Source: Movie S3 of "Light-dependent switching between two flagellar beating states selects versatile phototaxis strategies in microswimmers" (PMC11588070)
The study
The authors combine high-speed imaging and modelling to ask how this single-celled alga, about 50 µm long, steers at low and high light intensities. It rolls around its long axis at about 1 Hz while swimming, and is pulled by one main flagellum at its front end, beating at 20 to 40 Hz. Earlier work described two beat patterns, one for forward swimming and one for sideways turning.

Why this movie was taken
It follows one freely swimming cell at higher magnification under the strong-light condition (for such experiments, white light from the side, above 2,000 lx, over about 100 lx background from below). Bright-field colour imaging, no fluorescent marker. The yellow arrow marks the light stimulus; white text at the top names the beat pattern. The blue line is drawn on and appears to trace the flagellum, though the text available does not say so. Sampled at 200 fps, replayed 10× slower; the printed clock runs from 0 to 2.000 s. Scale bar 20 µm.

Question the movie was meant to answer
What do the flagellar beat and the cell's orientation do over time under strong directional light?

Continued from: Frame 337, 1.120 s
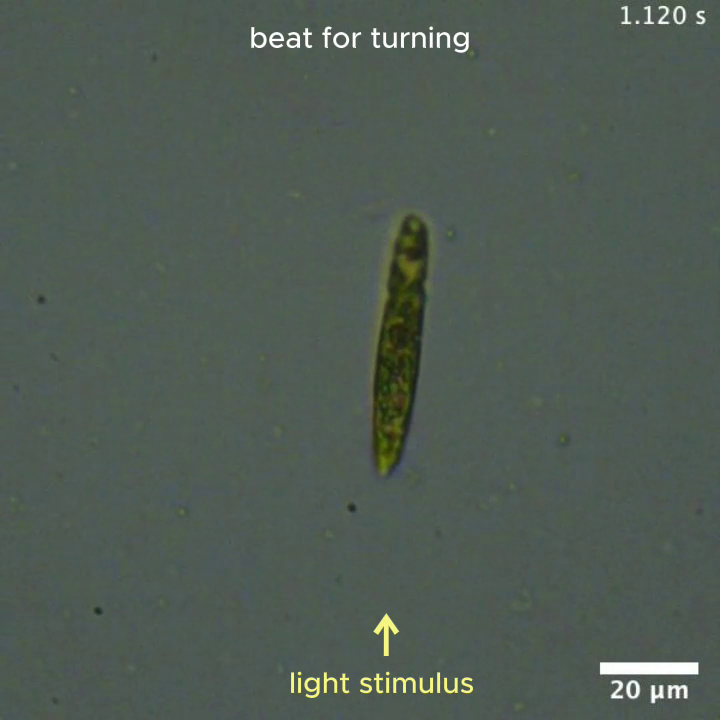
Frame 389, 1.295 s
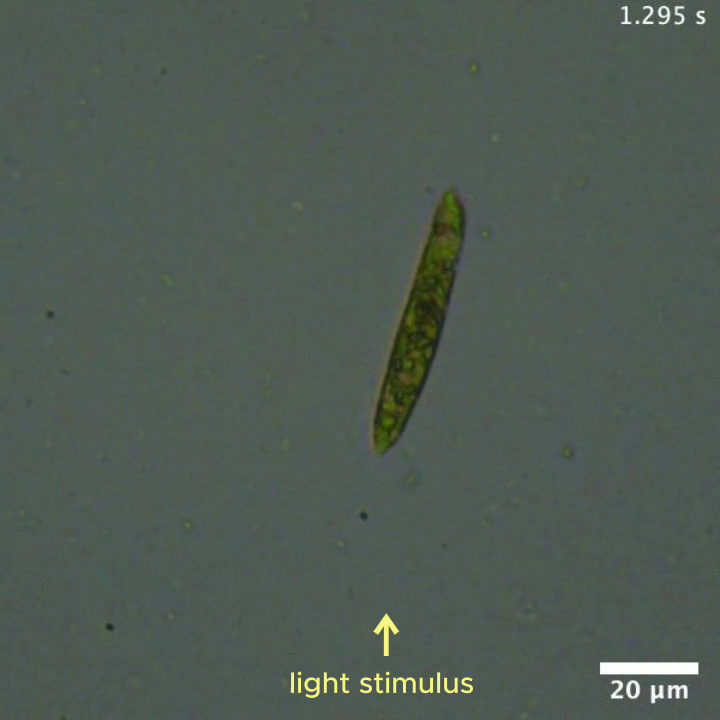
The cell is leaving its turning beat and swimming away from the light. The authors' turning label is gone by 1.145 s, and one last clear kick adds about 9° by 1.165 s. About half of it is then undone as the axis swings back from 196° to 191°, the first real reversal since turning began. From there the axis rocks by 3–6° roughly every 45 ms, about 22 Hz, while its mean creeps to about 196°. This is the recoil of forward swimming; the average turn rate has fallen from about 260 to 55°/s.

Relative to drifting particles, the cell advances 7–8 µm along its axis, about 45 µm/s, with little sideways slip. This supports the earlier hint of returning thrust, though it is still slower than the initial swim. Rolling resumes too: the reddish eyespot comes into view beside the reservoir, crosses the middle of the visible face and moves toward the other flank, while the chloroplast pattern slides across the body at roughly 1.5 Hz.

The one-way turn fades within roughly 0.1 s of passing alignment, consistent with body shading lowering cyclase activity and cAMP after a short delay. A response that simply times out would look similar, and the beat itself is not traced here.

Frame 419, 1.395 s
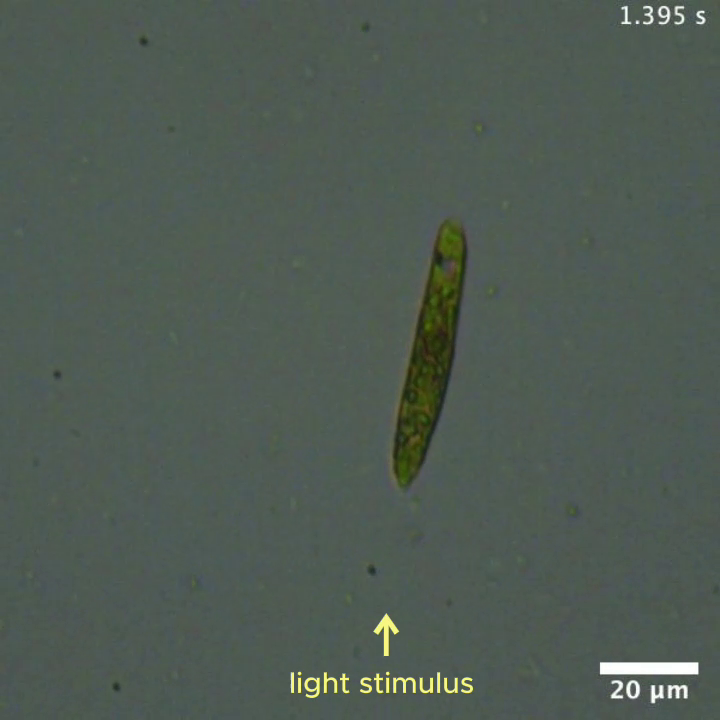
The cell is settling back into forward swimming with its tail to the source, and the one-way turn has ended. Its long axis no longer climbs: it rocks by 2–4° and drifts back from about 196° to 191°, slightly closer to directly away from the light. Reversals repeat roughly every 45 ms, which would fit one recoil per beat near 22 Hz, though no flagellum is traced to confirm it and the authors have not yet labelled the beat. Relative to nearby particles, the cell advances about 5.5 µm along its axis with almost no sideways slip. That is near 55 µm/s, up from 45, so thrust is still recovering. Cell and particles together shift about 12 µm toward the source, as stage movement or bulk flow would cause, so only the motion relative to the particles reports swimming.

Rolling continues, since the eyespot reaches and darkens at one flank while the reservoir becomes clearer beside it and the internal bodies rearrange. Rolling would average out any sideways bias in the beat, while the chloroplast-filled body probably keeps shading the photoreceptor, so turning need not restart.

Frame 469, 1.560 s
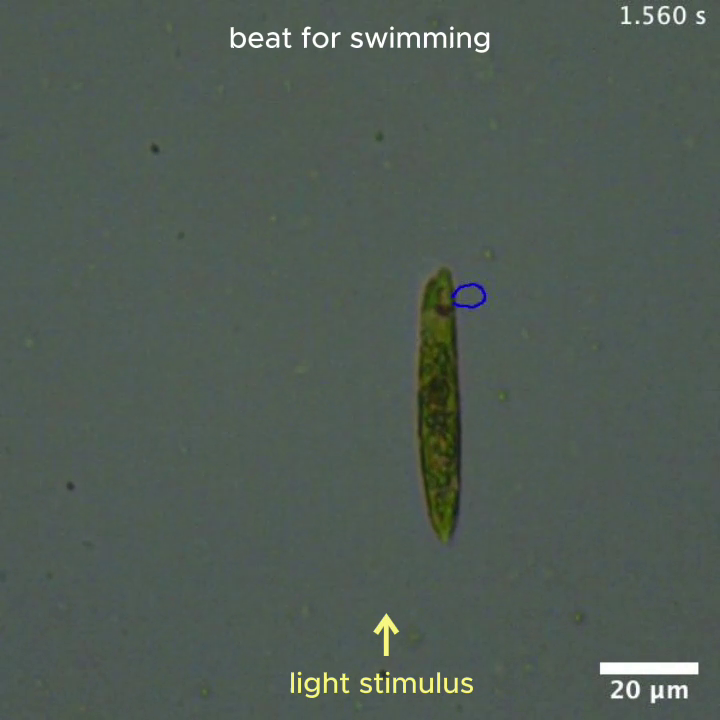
The cell has returned to its forward-swimming beat and now points almost directly away from the light. The authors' swimming label is back by 1.460 s, and the flagellum, traced again, mostly loops beside the front rather than ahead of the tip as during turning. The long axis swings from about 190° to 184° by 1.420 s, then settles near 180° with about 2° of rocking. Relative to particles, the cell advances 11–12 µm, about 70 µm/s, approaching its initial speed, so thrust has largely recovered.

Rolling is back at full pace: the eyespot crosses from one flank past the midline, roughly a third of a turn in 0.165 s, so the roll is again near 2 Hz, as before the turn. With the source behind, the body probably shades the photoreceptor through most of each roll, helping to keep the turning beat off.

Cell and nearby particles together shift by about 22 µm toward the source, which could be stage motion, so the swimming speed is best read against the particles.

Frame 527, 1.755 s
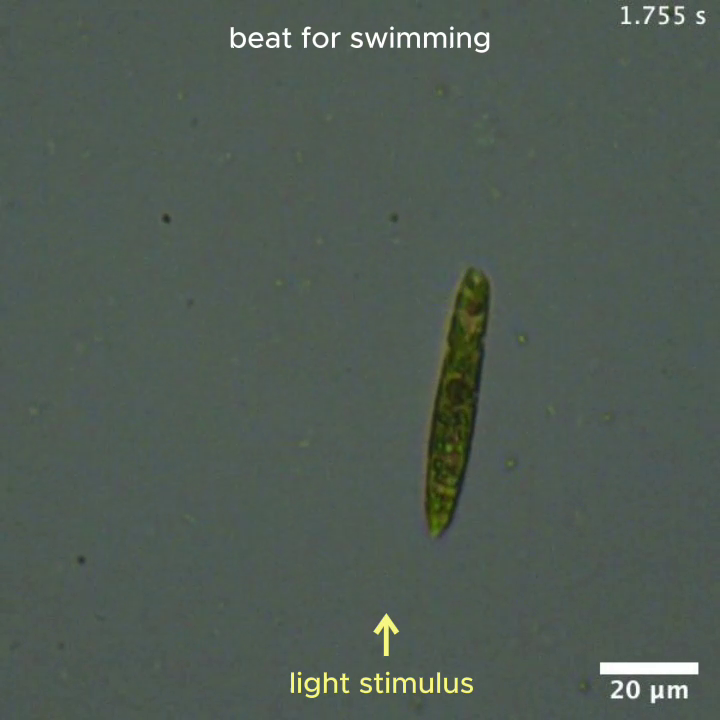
The cell keeps its forward-swimming beat and pulls itself away from the light, advancing about 15 µm relative to nearby particles. That is about 75 µm/s, close to its initial pace, so thrust has nearly or fully recovered. The traced flagellum loops beside one flank, then the other, then both, again as expected from a three-dimensional wave passing around the body.

The long axis tilts from nearly aligned to about 9° off the beam, at an average of about 50°/s, without the repeated large kicks of turning. This is more likely part of a helical wobble than a new response.

Rolling continues: the eyespot reaches one flank by about 1.65 s, stays at that edge until about 1.70 s, then moves back to the midline by 1.755 s. The chloroplast pattern does not retrace its path as the eyespot turns back, so the spot has passed onto the opposite face in a full roll near 2 Hz rather than rocking. At so small an angle, the chloroplast-filled body probably still shades the photoreceptor, helping to keep the turning beat off.

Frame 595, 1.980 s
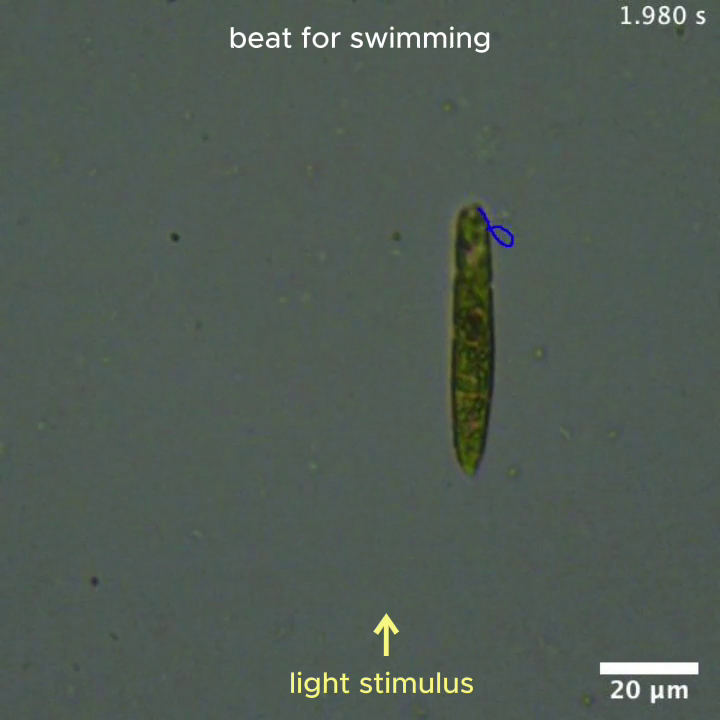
The cell keeps swimming away from the light with its forward beat, and its long axis comes back from about 8–9° off the beam to almost exact alignment. This return is gradual, near 35°/s without large kicks, which supports the earlier reading of a wobble rather than a new turn. The cell advances about 16 µm relative to particles, near 70 µm/s, and the traced flagellum loops back beside one flank.

The cell keeps rolling: the eyespot moves from the midline to one flank by about 1.88 s, then shifts back inward, darker. The internal pattern seen near 1.37 to 1.49 s returns from about 1.9 s, so this is continuous rolling, one turn in just over 0.5 s or nearly 2 Hz, and not rocking.

Over the movie, under strong light, the cell spends roughly 0.8 s turning with little roll, which reverses it; rolling and thrust then return. Chloroplast shading of the photoreceptor, lowering cyclase activity, could keep the turning beat off, but one cell without a dark control cannot show this.

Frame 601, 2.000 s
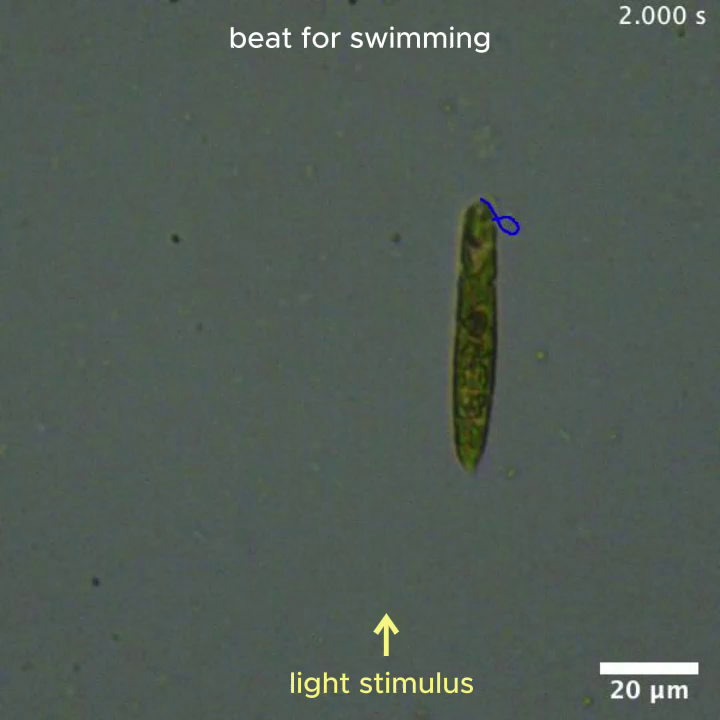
The cell is still in its forward-swimming beat, and nothing new begins in these last 20 ms, less than one beat at the 17–20 Hz seen during turning. It pulls itself about 1 µm away from the light relative to nearby particles, roughly 55 µm/s, although such a short distance cannot establish slowing. The traced flagellum keeps its loop swept back beside one flank, and the long axis tilts by only 1–2°, the size of earlier single-stroke rocking.

The probable eyespot becomes darker and edges toward the midline while the reservoir and round mid-body organelle sharpen, consistent with continued rolling, though a focus change could contribute.

The cell therefore ends with its tail to the source. In this orientation its chloroplasts probably still shade the photoreceptor, which would help keep cyclase activity too low to restart turning; neither is measured here.

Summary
Euglena gracilis steers by switching one front flagellum between a beat that pulls and rolls it and a beat that pushes its front sideways. From 0 to about 0.265 s, this cell swims toward the light at roughly 80–90 µm/s and rolls at about 2 Hz. Roll stops by about 0.3 s as turning begins. Loops travel from flagellar base to tip, and the body rotates in kicks at about 19 Hz while forward travel nearly stops. Each kick turns it about 10° until broadside (near 0.785 s), then 18–20°, then shrinks back to about 10°. The front points directly away from the light near 1.105 s, then overshoots by about 15°. One-way kicks end by about 1.165 s; rocking, thrust and roll return, the swimming label is back at 1.460 s, and the cell swims away from the source at about 70–75 µm/s, again rolling near 2 Hz. In other work, photoactivated adenylyl cyclases mediate the response to rising light [PMC5325543, PMC13024336]; here, chloroplast shading of the photoreceptor probably helps end the turn, but no signal is measured.

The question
Under strong directional light, the cell changes from swimming beat to turning beat and back, and reverses from facing the source to facing away. The movie shows the orientation clearly: front toward the light at 0.000 s, turning at 0.495 s, past broadside at 0.900 s, past alignment at 1.120 s and still facing away at 2.000 s. It answers the beat only partly. The traced flagellum shows both patterns, but no trace is drawn from about 0.65 to 1.46 s, so late turning strokes are inferred from body motion and labels. This movie alone does not establish light causation: it shows no light onset or dark control, and this is one cell. The same paper's pipette movies help: one held cell changes from loops beside the front to a flagellum extended ahead about 0.2–0.35 s after light rises from medium to high, and another changes back about 0.3 s after it falls.

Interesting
1. Roll nearly stops during turning. The chloroplast pattern slides at about 2 Hz before, freezes from 0.3 to about 0.6 s, has advanced only a fraction of a turn by 1.05 s, then moves again. The cell stops with its eyespot toward the side it turns to, so at broadside the spot would face away from the source and should not shade the photoreceptor. That could hold the turning beat on. The roll arrest is well supported, except for 0.7–1.0 s when the cell tilts out of focus; the light-sensing consequence is a guess. Test by tracking eyespot and flagellum in three dimensions with light from different sides.

2. The one-way turn ends less than 0.1 s after alignment but almost 0.4 s after broadside. A fall in light once the body starts to shade the receptor, followed by a lag like the 0.3 s of the pipette cell, would fit; cAMP itself changes measurably within 100–200 ms [PMC13024336]. A response of fixed length would also fit. Test by switching the light off, or moving it, mid-turn, with a cAMP sensor and cyclase knockdown.

3. The turning beat is slower, about 19 Hz against 24 Hz in the first swim and 22–23 Hz afterward, judged from body motion in each phase. Switching may change frequency as well as waveform. Moderately sure for this cell. Test by tracing many complete beats in many cells.

